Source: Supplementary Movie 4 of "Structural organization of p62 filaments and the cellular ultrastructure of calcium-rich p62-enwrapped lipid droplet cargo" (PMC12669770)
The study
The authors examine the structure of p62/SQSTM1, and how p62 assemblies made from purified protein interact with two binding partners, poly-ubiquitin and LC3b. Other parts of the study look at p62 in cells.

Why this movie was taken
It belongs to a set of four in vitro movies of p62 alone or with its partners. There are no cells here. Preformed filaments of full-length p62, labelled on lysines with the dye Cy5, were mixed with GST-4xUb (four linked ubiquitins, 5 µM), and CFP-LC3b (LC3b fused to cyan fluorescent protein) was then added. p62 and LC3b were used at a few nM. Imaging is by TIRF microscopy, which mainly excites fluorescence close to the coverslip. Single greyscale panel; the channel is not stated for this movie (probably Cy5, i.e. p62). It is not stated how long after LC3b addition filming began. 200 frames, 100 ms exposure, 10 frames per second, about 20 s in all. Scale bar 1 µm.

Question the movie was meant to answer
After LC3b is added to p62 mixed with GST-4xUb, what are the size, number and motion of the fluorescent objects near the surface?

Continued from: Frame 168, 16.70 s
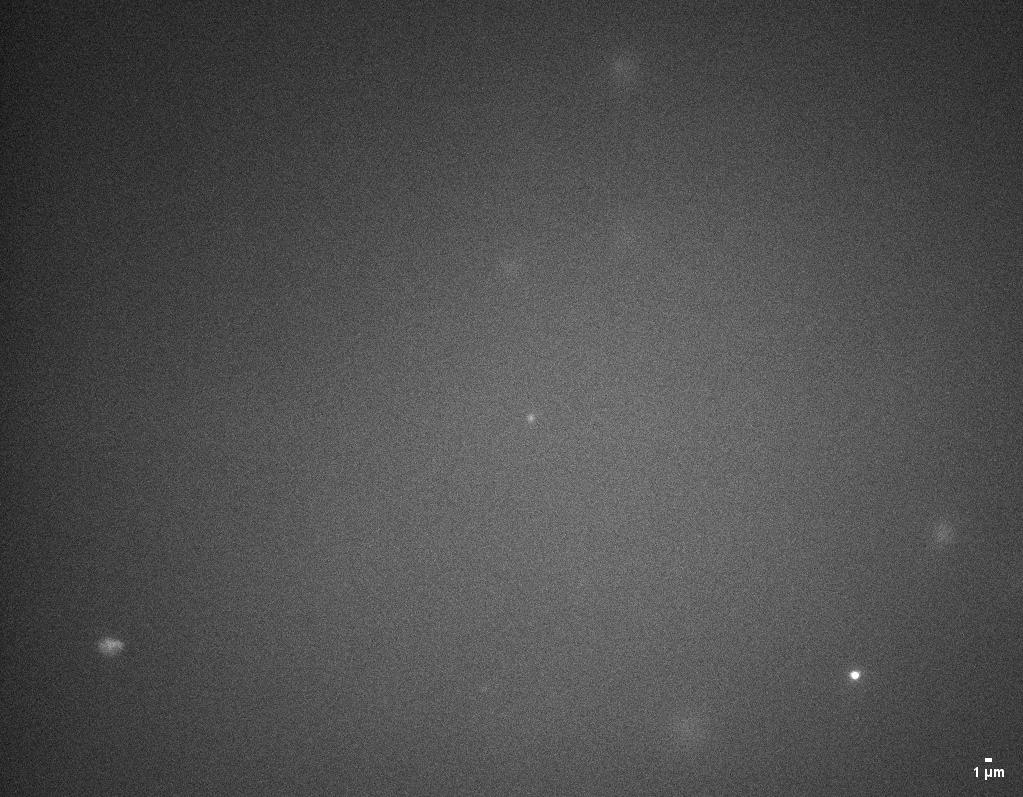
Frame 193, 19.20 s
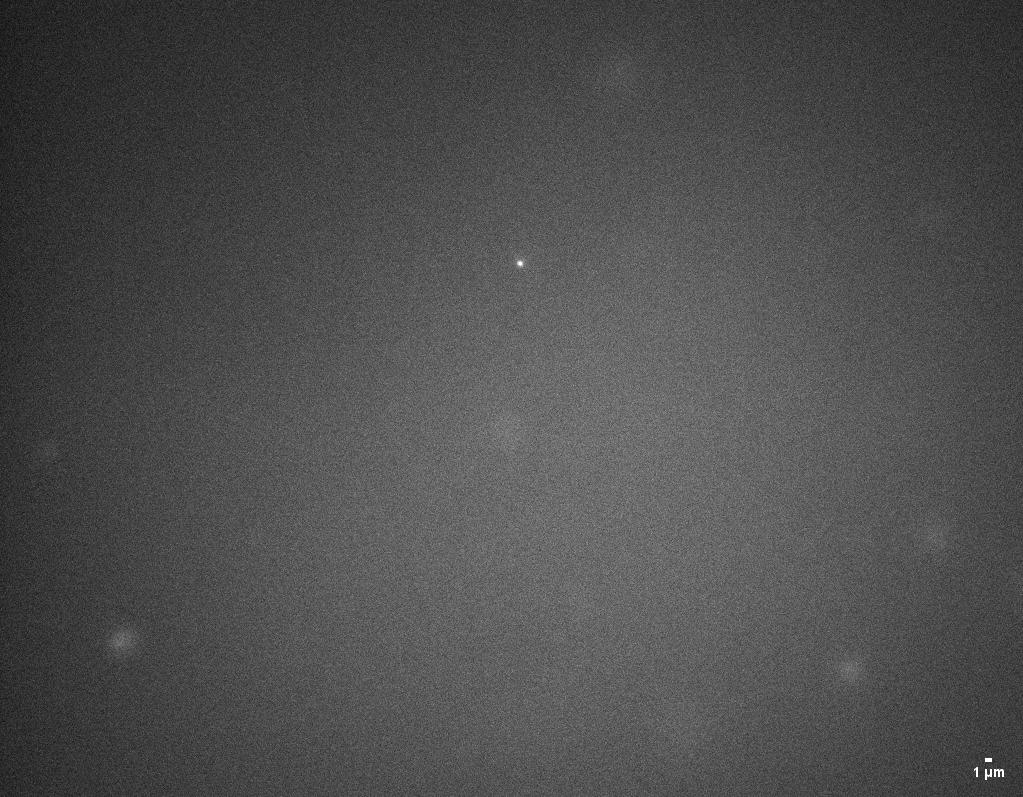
The p62 clusters are still assembled near the end, though nearly all are out of focus at 19.2 s. The left cluster stays lumpy and about 3 µm long, tilting obliquely, until it blurs after 18.4 s. It shows no lasting rounding or splitting, as expected if its filaments and ubiquitin bridges relax slowly. The lower-right cluster keeps changing axis as a small body about 1.4 µm long until 17.4 s, then softens into a dim disc as it leaves focus. Large clusters move only about 1–2 µm.

Smaller assemblies are livelier: the central one moves about 3 µm in 0.5 s, then fades into a widening disc from 18.4 s. The particle above centre sharpens from a faint disc almost in place, so it did not newly assemble. Its right-hand neighbour comes into focus and flips between horizontal and upright from 17.9 to 18.8 s, probably a tumbling short filament.

So p62 persists as freely moving clusters and small particles, with no further dispersal or growth in view. Against the almost immobile, roughly 6 µm p62–GST-4xUb mass seen without LC3b, this population fits clusters that LC3b had already broken into smaller mobile pieces, though the breaking itself is not recorded.

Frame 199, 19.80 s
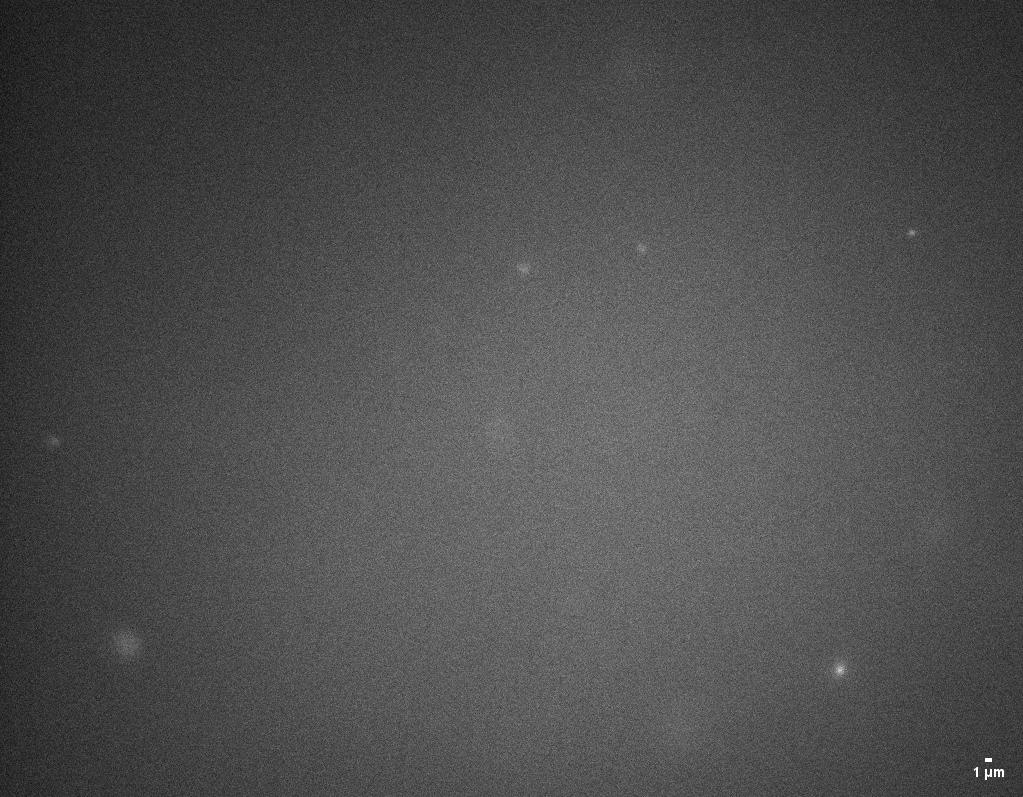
P62 assemblies keep diffusing and tumbling to the end of the movie, with no visible merging or breakup. The small particle above centre is slightly elongated at 19.4–19.5 s with a changing axis, round again at 19.6 s, then dims and broadens within 0.2 s as it leaves focus. The central assembly, last seen fading into a disc, sharpens at 19.4 s and blurs again, so it had not dissolved. The particle to the upper right also emerges from a faint disc and travels about 3 µm in half a second, against about 1–1.5 µm for the lower-right cluster. That order fits their sizes, but single half-second steps scatter too widely to prove it.

The lower-right cluster refocuses into a small body about 1.5 µm long, its length before it blurred, so it survived. The left cluster stays too blurred to judge.

Over these 20 s, then, the assemblies neither disperse further nor regrow. If LC3b loosened larger clusters, it did so before filming, leaving stable, mobile pieces; binding itself is not shown here.

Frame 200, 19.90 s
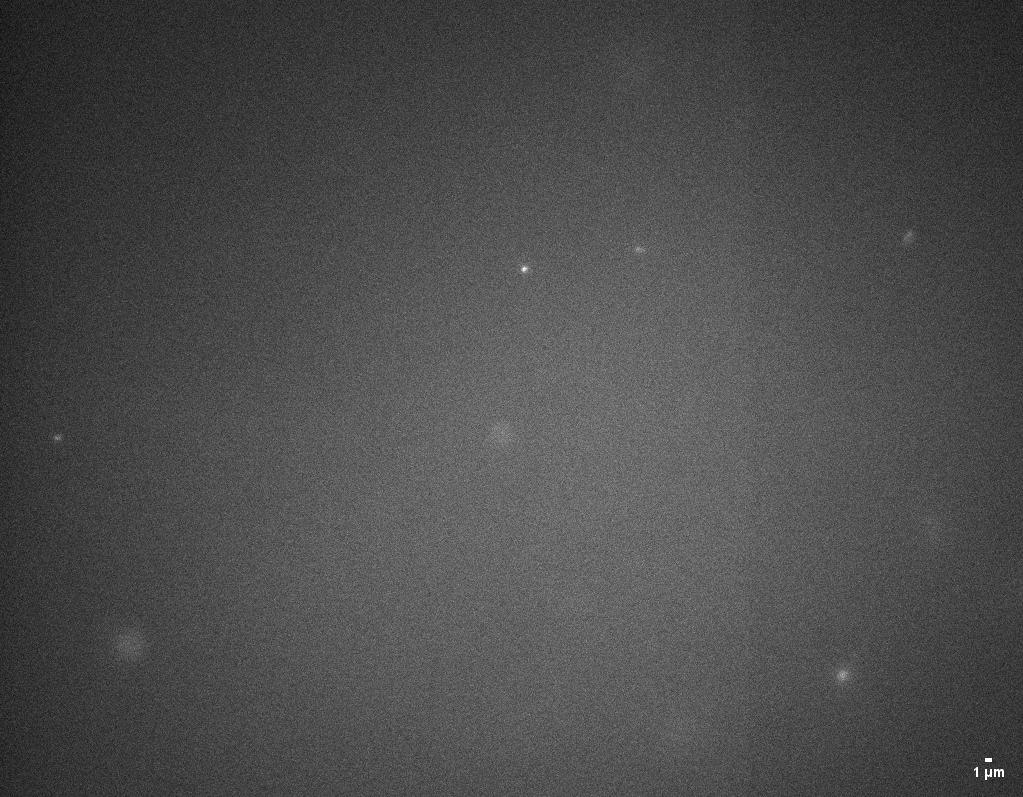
The p62 assemblies remain separate and mobile in this final tenth of a second, and their changes fit focus and tumbling rather than assembly or loss. The small particle above centre sharpens from a soft spot to a bright point almost in place, confirming that its dimming at 19.8 s was defocus. The left-edge particle also sharpens, while the lower-right cluster and upper-right particle soften. Opposite changes like these suggest different heights, through a small focal shift or independent vertical diffusion. The upper-right particle now looks obliquely elongated, perhaps a short filament turning, though motion blur could mimic this.

The lower-right cluster steps about 0.8 µm, much like the upper-right and left-edge particles, while the small one above centre barely moves. Single Brownian steps scatter widely, so one step says little about size.

The movie ends with small, mobile p62 assemblies and nothing resembling the near-immobile, roughly 6 µm mass seen without LC3b. That contrast fits loosening by LC3b before filming; the frames themselves show neither its binding nor that step.

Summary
P62 filaments display many UBA domains, so linked ubiquitins can bridge them into clusters; LC3b docks on a separate motif, the LIR. Without LC3b, the companion p62–GST-4xUb sample is one irregular mass about 6 µm across that hardly moves. Here, after LC3b, p62 (if this is the Cy5 channel) is already in many separate, mobile assemblies at 0.00 s, with no network. By 4.20 s the larger ones prove to be composites of joined lobes, 2–3 µm long, whose parts tumble together; the right-hand doublet is still two-lobed at 12.1–12.5 s and the left cluster still lumpy at 16.70 s. Smaller particles, some probably short filaments, move faster throughout. Assemblies spread into discs and return compact within a second, too fast for protein to disperse and regather, so these were focal changes. The state fits clusters that LC3b had broken into smaller diffusing pieces before filming. During the 20 s I saw no further breakup, lasting merger or growth, so the dissolution itself is not recorded.

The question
In focus, assemblies range from dots and rods of about 1–2 µm to composites 2–3 µm long (4.20, 16.70 s), all smaller than the roughly 6 µm mass without LC3b. Roughly five to ten are discernible at a time, but focus changes that count. They diffuse and tumble freely: about 0.3–0.5 µm²/s for the large ones and 1–1.6 µm²/s for small ones, against about 0.015 µm²/s for that mass. None visibly stays stuck to the coverslip, and the broad discs show that many lie outside the focal plane, so "near the surface" holds only loosely. Compared with that control, objects after LC3b are smaller, more numerous and far more mobile. LC3b as the cause is inferred: the movie has no view before addition and no LC3b signal, and the control is one mass in a different, smaller field.

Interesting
1. LC3b may loosen the ubiquitin-bridged network while sparing filaments. Earlier work found that LC3B slows cluster growth through the LIR [PMC5830917] but does not disrupt p62 oligomers [PMC4684078]. Similar small, mobile objects appear in the p62-alone movie. Moderately sure; following one large mass while LC3b is added, with a LIR mutant as control, would test it.

2. Joined lobes did not round up while in view (4.20–5.7 s, 8.1–12.5 s). The remaining pieces may be gel-like, or bundles of filaments that resist fusion, as earlier clusters with almost no p62 recovery after bleaching suggest [PMC5830917]. I am fairly sure of the shape, less of the material state. Bleaching these pieces, and hour-long imaging of touching ones, would help.

3. The left cluster shifts about 6 µm rightward from 4.20 to 19.90 s, and the bottom one about 8 µm leftward over the movie, although both take small steps. Opposite directions argue against stage drift and hint at weak local flow, though chance could explain it. One brief shift at 1.5–2.0 s, when all five brighter assemblies slid the same way, was shared and probably instrumental. Inert beads of known size in the same chamber would separate these and calibrate particle sizes.

